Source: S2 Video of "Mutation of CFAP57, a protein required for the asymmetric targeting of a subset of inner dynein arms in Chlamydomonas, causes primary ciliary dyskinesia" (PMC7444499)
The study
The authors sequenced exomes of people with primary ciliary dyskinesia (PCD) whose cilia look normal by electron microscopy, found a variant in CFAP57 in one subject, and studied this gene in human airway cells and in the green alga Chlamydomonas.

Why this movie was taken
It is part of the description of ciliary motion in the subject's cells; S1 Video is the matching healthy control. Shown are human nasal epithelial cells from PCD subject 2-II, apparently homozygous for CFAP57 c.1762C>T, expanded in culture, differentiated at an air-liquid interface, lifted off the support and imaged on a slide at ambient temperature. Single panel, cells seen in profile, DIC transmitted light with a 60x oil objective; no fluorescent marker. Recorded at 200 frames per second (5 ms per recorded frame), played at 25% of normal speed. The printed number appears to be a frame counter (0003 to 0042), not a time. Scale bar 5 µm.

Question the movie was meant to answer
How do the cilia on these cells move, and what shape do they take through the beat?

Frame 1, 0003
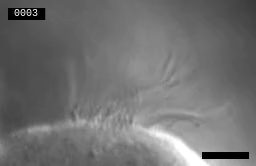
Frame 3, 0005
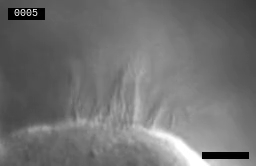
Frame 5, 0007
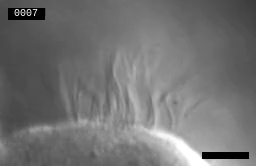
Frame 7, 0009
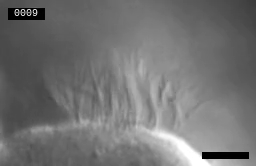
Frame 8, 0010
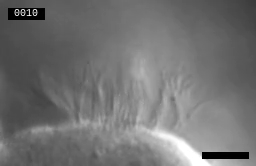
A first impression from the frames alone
Two swings of nearly equal duration, so the beat is close to reciprocal in time. Seen: the lower shafts take about four counts to rise away from the slope (0003-0007, 0017-0021, 0030-0034) and about four to fall back (0010-0014, 0023-0027, 0036-0040). Curved, lagging tips appear in both directions, and central cilia reach 7-8 µm late in the away swing instead of curling low. My earlier notes on the control (not shown here) record a fast sweep, a rest of about half the beat and a slow curled return. Established: at low Reynolds number, net pumping needs spatially non-reciprocal motion; equal timing alone does not abolish it. Inference: the curled, low return may be what is weakened, leaving rhythm intact while pumping falls.

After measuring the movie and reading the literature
Patient's cilia swing both ways equally fast
In the one patient cell filmed, cilia take about as long to swing one way as the other over three beats, unlike the one control cell, but the cilia are still bent differently in the two directions, and the paper already describes most of this patient's cilia as beating symmetrically.

Airway cilia normally make a quick effective stroke, rest, and return more slowly. The first reader noticed that in a patient with no CFAP57 in the axoneme the cilia rise and fall in about the same time, and proposed that the curled low return is weakened.

The part of that proposal about shape came out against it. If the return had lost its curl, a cilium should look alike in both directions at the same base angle. It does not, in 3 of 3 beats. In the centre, at a base angle of 12 degrees, the outer part is in line with the base going away and bent back by 12 to 14 degrees coming back; on the slope the difference is larger, about +29 against -34 degrees. Slope cilia also rise with their outer parts still trailing low. The control difference is no larger, though the two views are unmatched. The second part, reduced pumping, could not be tested, since no movie measures flow.

The timing is real in this one cell. Over three beats, all 17 complete swings of the centre and slope shafts last 1.95 to 3.85 frames, with away and back means within about a tenth; a separate fit agrees to within 0.6 frame, and kymographs show it by eye. In the one control cell the same measure finds the slow swing longer than the quick one in 3 of 3 beats, about twofold or more. The control also rests longer at the end of the quick stroke, while the subject spends more time at the opposite end. The left tuft gave conflicting answers, and I claim nothing there. At 5 ms per frame, small inequalities would be missed.

The best explanation is the authors' own. They write that in most patient cells the waveform appeared symmetric with no clear effective and recovery stroke. Fig 3D traces this very cell, marking the left cilium as symmetrical and drawing others at distinct stroke ends. What they do not give, in what I read, is durations. Left over is a small detail: equal times can coexist with unequal shapes.

That CFAP57 loss causes this is inferred. The comparison is one cell against one, seen from different angles, and this cell beats faster (15 Hz at 200 fps) than the patient mean of 10.75 Hz. The knockdown movies could not be measured. Tetrahymena lacking neighbours of Fap57 have smaller strokes or a delayed recovery bend, so some waveform defect is expected. Isolated cilia in several cells at higher speed and matched view would decide it.

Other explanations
1. Cell geometry or viewing angle: this cell bulges and its cilia fan over a slope; control seen differently. For: unmatched views. Against: projection would not easily remove unequal durations (inference). 0.25.
2. Ordinary cell-to-cell variation or a faster cell. For: 1 cell each; authors say some patient cells look normal; this cell runs at 15 Hz at 200 fps, above the patient mean of 10.75 Hz. Against: authors report symmetry in most. 0.22.
3. Measurement artefact: boxes mix several cilia and each swing spans 2-4 frames. For: the left tuft fit reversed on per-beat counting. Against: centre and slope agree between two methods and kymographs. 0.08.

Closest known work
PMC7444499 (source, opened): nearest; same cell and the claim of a symmetric waveform. Left as new: durations per swing in one cell, and that symmetry in time coexists with a shape difference.
PMC6208767 (opened): Tetrahymena lacking Fap43/Fap44, near Fap57: strokes about half size; extent, not timing.
PMC7987202 (opened): loss of Ccdc113/Ccdc96, near Fap57 and dynein g: delayed curvature shift in the recovery stroke; different genes and organism.
PMC3753302 (opened): CCDC65 PCD with limited stroke; not equal timing.
PMC9977434 (opened, passages): CFAP57 variants in infertile men; no airway waveform in passages read.
PMC6197291 (abstract only): isolated tracheal cilia beat asymmetrically, tip paths differing in height.

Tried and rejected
Left-tuft asymmetry, claimed in my first draft from the harmonic fit: withdrawn, because per-beat counting does not show it. S4/S6 kymograph velocities: inconsistent between heights. Normalised loop area (0.16, 0.61, control 0.29): box-dependent. Proximal control box: unstable ratio 0-14.6 under jitter. S1 self-similarity including the flickering cell edge peaked misleadingly at lag 18; above the edge 24-25 and 49. Absolute beat frequency of S1 not claimed: its counter steps by 3.

